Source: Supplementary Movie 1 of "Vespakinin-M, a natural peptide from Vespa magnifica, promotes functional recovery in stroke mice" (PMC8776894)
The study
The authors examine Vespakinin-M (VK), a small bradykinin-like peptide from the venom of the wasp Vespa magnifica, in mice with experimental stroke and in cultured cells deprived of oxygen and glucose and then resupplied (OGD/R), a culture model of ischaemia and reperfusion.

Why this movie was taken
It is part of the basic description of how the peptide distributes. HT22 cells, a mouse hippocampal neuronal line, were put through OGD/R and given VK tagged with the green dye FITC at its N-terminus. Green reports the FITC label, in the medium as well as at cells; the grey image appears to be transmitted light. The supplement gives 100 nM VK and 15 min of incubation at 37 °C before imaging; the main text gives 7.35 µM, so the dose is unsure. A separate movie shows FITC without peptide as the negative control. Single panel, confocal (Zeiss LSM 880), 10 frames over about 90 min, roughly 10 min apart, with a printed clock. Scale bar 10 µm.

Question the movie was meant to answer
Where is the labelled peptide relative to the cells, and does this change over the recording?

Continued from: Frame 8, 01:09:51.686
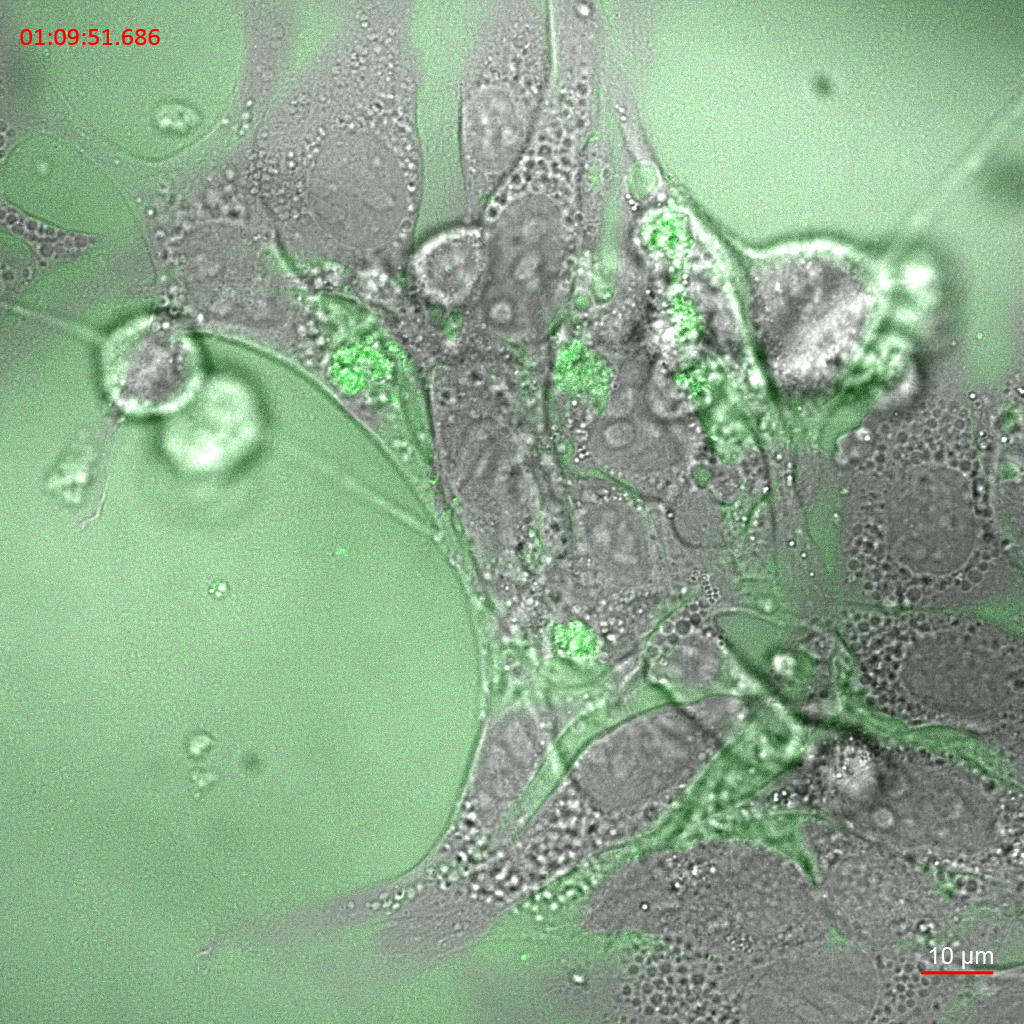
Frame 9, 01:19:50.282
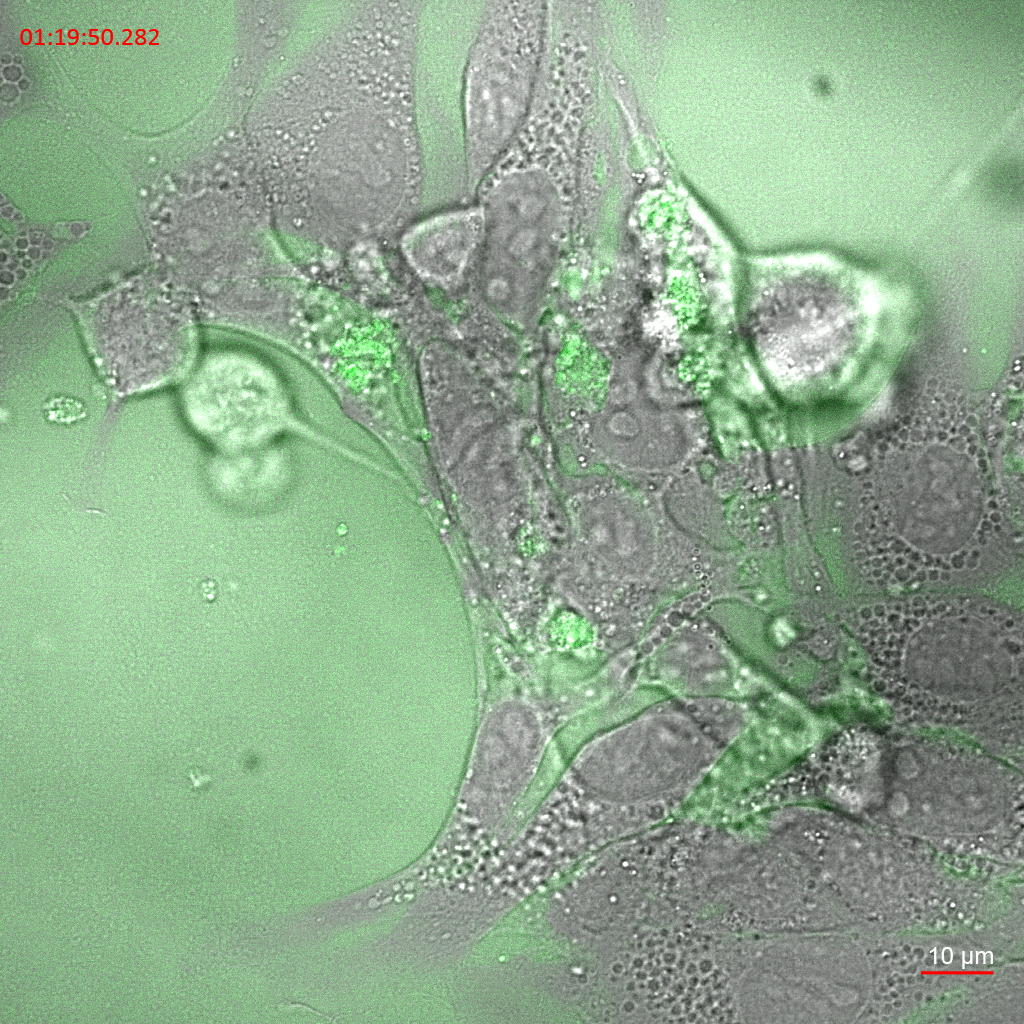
One of the two spheres left by the tapered neuron is now respreading. It has become a flatter, angular cell pinned at its corners, with a dark interior, which argues against irreversible detachment or death. The other has come into better focus as a granular sphere about 14 µm across, holding the old tether to the lower group, with the smaller blurred body still beneath it. Two similar cells, one respreading and one still round, fit a recent division; in other cultured cells, daughters respread along retraction fibres into the mother's former footprint (PMC7614879). I saw no furrow, so a neighbouring rounded cell remains possible.

FITC-VK reads at the level of the medium right across the second sphere. The fluorescence section probably passes beneath a cell lifted off the dish, so this isn't entry.

The thick-process cell stays rounded. Its dark centre, the part still in the section, has shrunk by about a third while its margin reads as medium, so it is probably still lifting its edges. Only blurred material marks its labelled bodies at the rim, so I can't confirm them.

Most bright clusters persist. One faint patch near the central cells looks more compact, but focus could account for that. The lower-group daughters have spread until the cleft between them is almost gone, and nuclei still exclude FITC-VK.

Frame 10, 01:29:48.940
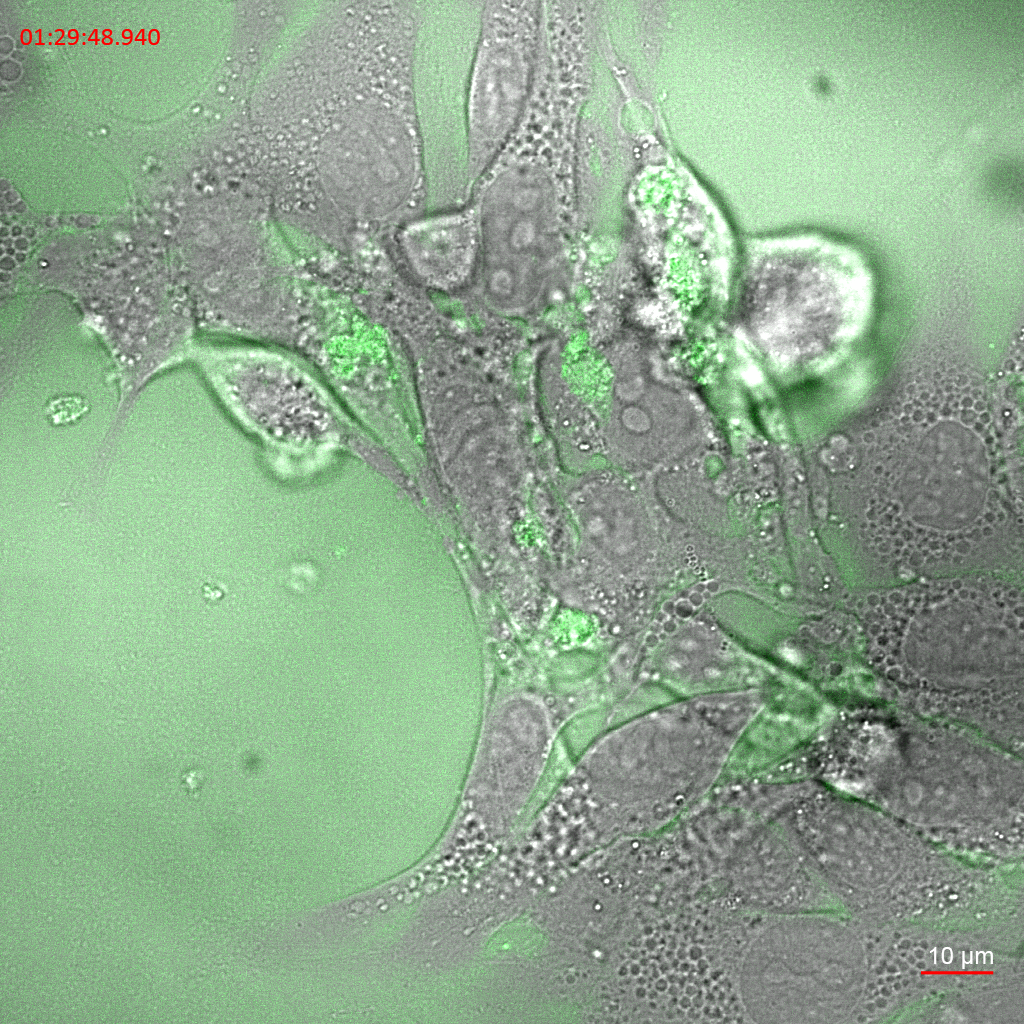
Both cells left by the tapered neuron now spread, so they are alive and attached. The angular cell flattens into a broad granular sheet. Its partner changes from a sphere to a spindle, with a dark interior and processes at both ends, one of them along the old tether. The interior that read as medium while the cell was round now excludes FITC-VK, so the sphere had been raised above the section, not filled. Near-simultaneous respreading makes two daughters of one division more likely, though no furrow or chromosomes were seen. A small blurred bulge remains on the spindle's flank and is probably the body the tapered neuron has carried throughout.

In the lower group, a daughter of the clear division again shows a nuclear outline in a spread cell, as expected after mitotic exit.

The thick-process cell stays rounded, its dark centre intact. Beside it, two granular clusters lie within the outline of the elongated refractile cell that has carried label there since clock zero, either inside it or on its surface.

After 90 minutes, most visible nuclei and cytoplasm still exclude FITC-VK. The peptide's label stays in medium and in local, cell-associated clusters without clear overall accumulation; this movie supports retention, but doesn't establish receptor binding or uptake.

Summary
Over about 90 min after OGD/R, HT22 neurons mostly keep FITC-VK outside: their nuclei and most of their cytoplasm stay darker than the medium, so general membrane leakage is unlikely. From clock zero, granular clusters up to two or three times brighter than the medium sit beside nuclei and at cell contacts. Several persist to 01:29:48 and some keep pace as neurons move, so label is retained locally by attachment, in folds or inside compartments. In HEK cells, a bradykinin homologue fused to GFP enters endosomes only when B2 receptors are expressed (PMC4184569); nothing here identifies that route.

The cells remain mechanically active and still divide. In the lower group one cell loses its nucleolus early, lines up a metaphase plate by 39:55, separates two chromosome bands by 49:54, is two cells by 59:52 and respreads by 01:09:51. A tapered neuron draws up by 49:54; two spheres stand there at 01:09:51 and both have spread by 01:29:48, probably a second division, though no chromosomes or furrow are seen. The thick-process neuron contracts around one hour and stays domed. Where cells lift off, FITC-VK reads as medium beneath them, which can look like entry. The labelled body on the tapered neuron's flank falls to medium level by 39:55 but can probably be followed as a blurred bulge to the end.

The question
This movie answers the question partly. FITC-VK label is in the medium, in gaps between cells, and in bright clusters at or within some cells, while most nuclei and cytoplasm exclude it. The pattern is already present at clock zero and recognisable throughout. The area of bright clusters dips by about 40% by 49:54, then partly recovers; one central cluster and those on the upper refractile cell grow late, but cells and clusters also move through the optical section, so there is no clear overall accumulation. First contact with the peptide came before filming. One plane cannot separate surface binding from uptake, FITC does not prove intact peptide, and acid could hide endosomal label. In the separate dye-only movie, medium label is similar and cells exclude it, but no comparable bright clusters appear in 90 min. That suggests the clusters need the peptide, with a caveat: those cells are rounder, clumped and carry less debris, so the cultures aren't matched.

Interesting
1. Neurons still divide after OGD/R with the peptide present. The lower-group series (39:55 to 59:52) is clear; the tapered neuron's pair (01:09:51 to 01:29:48) is only probable. Whether peptide or OGD/R changes division is untested. Image labelled histones, with vehicle and no-OGD/R controls.

2. Many neurons carry crowds of round bodies around the nucleus that exclude FITC-VK throughout. They could be lipid droplets or swollen vacuoles, perhaps from metabolic stress. Their presence is clear but their identity is not, and acid could quench FITC. Use a neutral-lipid dye, a lysosome marker and a pH-insensitive peptide tag, with untreated cells.

3. Smooth pockets with roughly medium-level label lie among the central and upper cells, unlike the granular clusters. One beside the upper refractile cell persists from about 29:56 to the end. Another seems to lie within the small refractile cell at 49:54 but is left outside it by 01:09:51, so that one is probably trapped medium. The others could be macropinosomes or gaps. Add a differently coloured dextran, take z-stacks, wash out the medium, and test a macropinocytosis inhibitor.

